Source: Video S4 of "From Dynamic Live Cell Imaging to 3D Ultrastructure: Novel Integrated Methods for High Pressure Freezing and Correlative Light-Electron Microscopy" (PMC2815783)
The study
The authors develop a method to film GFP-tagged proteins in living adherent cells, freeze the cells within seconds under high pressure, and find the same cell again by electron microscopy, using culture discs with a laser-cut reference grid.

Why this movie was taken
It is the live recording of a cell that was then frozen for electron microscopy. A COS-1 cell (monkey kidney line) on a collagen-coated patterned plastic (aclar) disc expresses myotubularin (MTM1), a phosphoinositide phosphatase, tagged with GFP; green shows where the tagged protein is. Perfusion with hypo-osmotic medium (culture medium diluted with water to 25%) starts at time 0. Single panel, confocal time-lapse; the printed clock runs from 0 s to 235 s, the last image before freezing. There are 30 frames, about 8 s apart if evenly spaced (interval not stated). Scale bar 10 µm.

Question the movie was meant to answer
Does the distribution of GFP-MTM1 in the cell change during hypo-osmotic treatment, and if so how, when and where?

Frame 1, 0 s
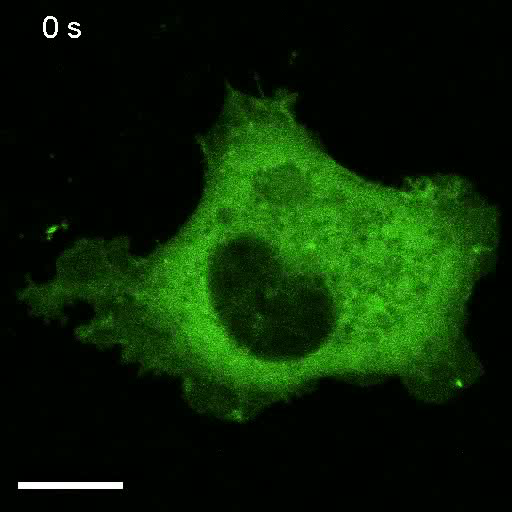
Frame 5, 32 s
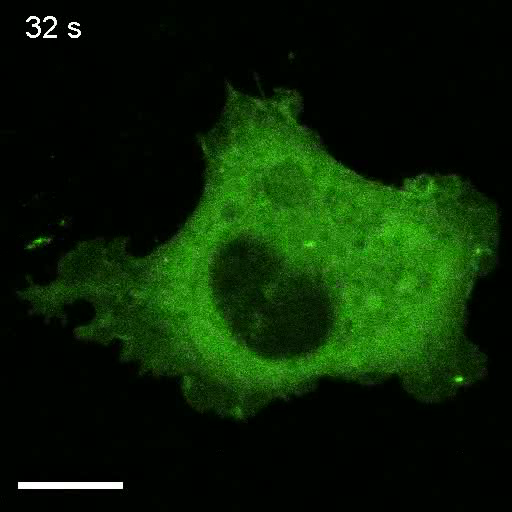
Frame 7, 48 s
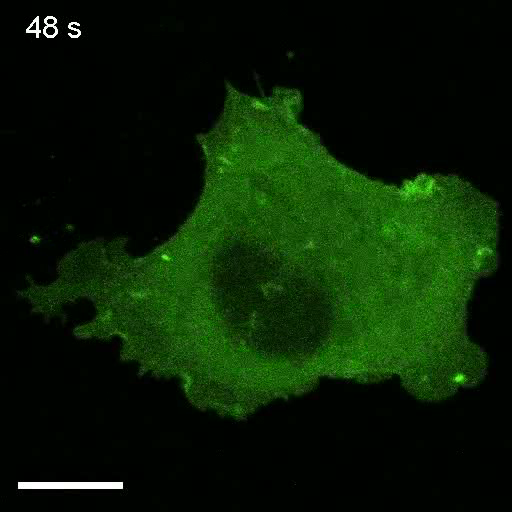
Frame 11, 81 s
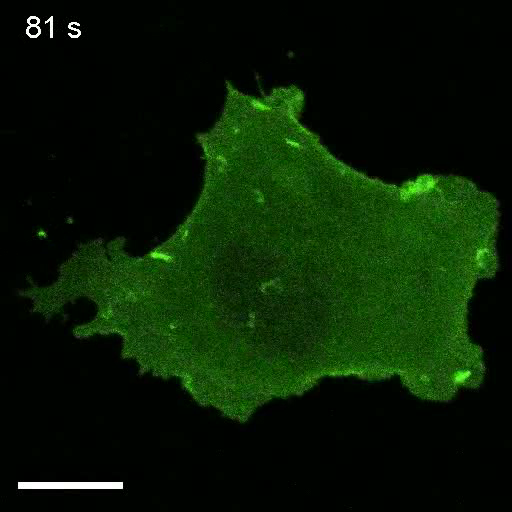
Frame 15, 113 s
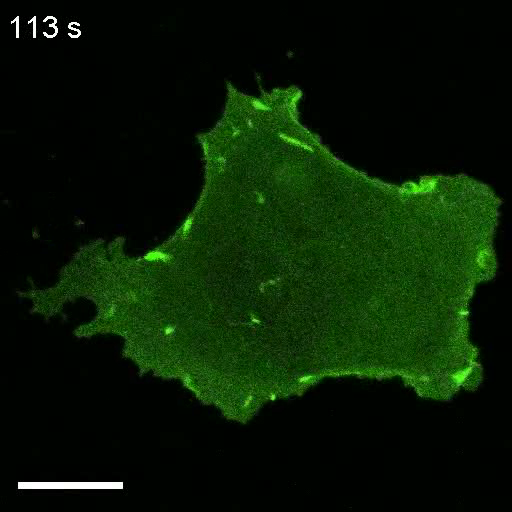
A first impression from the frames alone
A protein-excluding round patch inverts its contrast and becomes a persistent disc slightly richer in GFP-MTM1. Seen: from 0 to 32 s the patch, about 4 µm wide, is dimmer than the cytosol around it. It fades into the background at about 40-64 s. From about 81 s a diffuse round area at nearly the same place is slightly brighter than its surroundings, and it stays to 235 s without a sharp rim. The notes record only the dark state. A simple descent of the optical section would make the patch vanish but would not obviously make it brighter. Inference: a large organelle or vacuole could be pressing on the layer below it, MTM1 could coat its underside seen face-on (which would give a disc, not a ring), or cytosol could have filled a gap left by the organelle. If it is a coated underside, the repeated statement that no endosomal membrane is labelled would need revising. Slight sideways displacement, or two different structures at different heights, remains possible.

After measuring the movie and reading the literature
Dark round body looks bright as cytosol dims
In one cell in water-diluted medium, one large round body that began slightly dimmer than its surroundings ended up looking brighter, not because it gained signal but because the fluorescence around it faded faster; why it faded faster was not tested.

Missing tests first. There is no z-stack, soluble red protein or membrane marker, and brightfield gave no usable focus measure. The cause of the change is therefore inferred; only the change itself is seen, in one body of one cell.

That body, between the nucleus and the upper protrusion, starts at 0.82 of its surroundings and ends at 1.42, crossing at 40-48 s. Among 558 overlapping same-sized positions none outside this site reaches its late value, and 0 of 31 other dark spots in the cell ends above 1.1.

The body never gains signal. Its core runs 103, 97, 80, 53 in frames 1, 7, 13 and 30, while cytosol runs 142, 90, 63, 41. In the first 48 s cytosol loses 36%, the body 6%; after about 97 s both fall by the same factor. 'Becomes richer' should read 'fades later'. 'Protein-excluding' is probably too strong, because the patch begins at about three quarters of cytosolic brightness with a steep edge, the nucleus near a quarter.

Video S3 offers an analogy, not a repeat. In 1 of 3 hypo-osmotic pulses one nucleus, by then holding much GFP, goes from 0.77 to 1.52 of the cytosol and back to 0.80 on washing; in the other two, with little GFP, it stays below 1. A filled compartment can thus invert without visible enrichment. I put this explanation at about 50%.

Several measurements pull the other way. The body shrinks from 4.7 to 3.4 µm and shifts 1.2 µm; the nuclear edge fades; the left lamella brightens, although the right one later falls. In frames 7-13 this cell's nucleus gains 27% while the body loses 18%. The final body is no brighter than the left lamella. So the section is moving, and a low-lying pocket of cytosol remains possible (25%).

A coated vacuole membrane is less likely (12% as a rival, 10% as the full novel claim). One cell in Video S3 has bright rims, and one small vacuole rises from 46 to 182; this body shows neither a rise nor a bright rim.

The source paper's Fig 3E-F marks a 'large vacuole' in this same frozen cell under the same needle, probably this body, and Fig 3D prints both states without comment in the passages read. Figs 2, 4, S3, S4 and S5 add no test. The nearest general principle, compartments swelling less than the cell, is already in print. What is left is one time course of one body. Gold counts inside the starred vacuole in existing sections would be the most direct test of GFP content.

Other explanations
1. Plane descends past the organelle to cytosol or to a downward bulge of the ventral surface, with no special content. About 25%. For: left lamella rises, nucleus blurs, disc shrinks and shifts, final disc 52.5 about equals left lamella 52. Against: no bright disc under the larger nucleus or under any of 31 other dark spots; the right lamella rises only 80 to 88, then falls to 58, so lamella evidence is mixed.
2. GFP-MTM1 coats the vacuole's underside, seen face-on. About 12%. For: bright rims around vacuole-like bodies in Video S3 (1 cell); one small dark vacuole there rises 46 to 182, then returns to about 55. In Video S3, 11 of 27, 8 of 15 and 6 of 26 dark spots exceed 1.1 in pulses 1-3, but needles and rims fall on them, so these counts do not discriminate. Against: this disc only loses signal; no bright rim passes in frames 6-8.
3. Two unrelated structures at different heights. About 8%. For: 1.2 µm offset. Against: overlap and continuous evolution.
4. Lensing, bleaching or scaling. About 5%. Bleaching alone cannot alter the ratio unless pools are isolated.

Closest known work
Nearest opened: PMC10850064 (passage opened), which cites Finan and coworkers that nuclear volume increase saturates in hypo-osmotic shock while cell volume keeps rising. Same: an enclosed compartment may swell less than the cell. Different: nuclei and volumes, no MTM1 or vacuole; its own shock is hyperosmotic. PMC2815783 (opened): same cell, vacuole as landmark only. PMC11599563 (passages opened): hypotonic vacuoles that are watery and exclude dyes, mostly hours later. PMC9655878 (search summary only): osmotically responsive GFP-MxA condensates. Left as new: one time course of one vacuole-like body crossing from dim to bright in the GFP-MTM1 channel.

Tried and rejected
Disc = a x cytosol + bleaching pool gave a = 0.03, 2.4% loss per frame (rms 2.3); rejected as a full account because frames 1-5 are flat and a late-only fit gives a = 0.28. Brightfield sharpness and correlation in Video S3 were not usable as a focus measure. Nuclear edge fits after about frame 20 are unreliable. Dark-spot counts in Video S3 are contaminated by needles and rims. Gold inside the vacuole cannot be counted: only a strip is printed. Searches found no direct match.

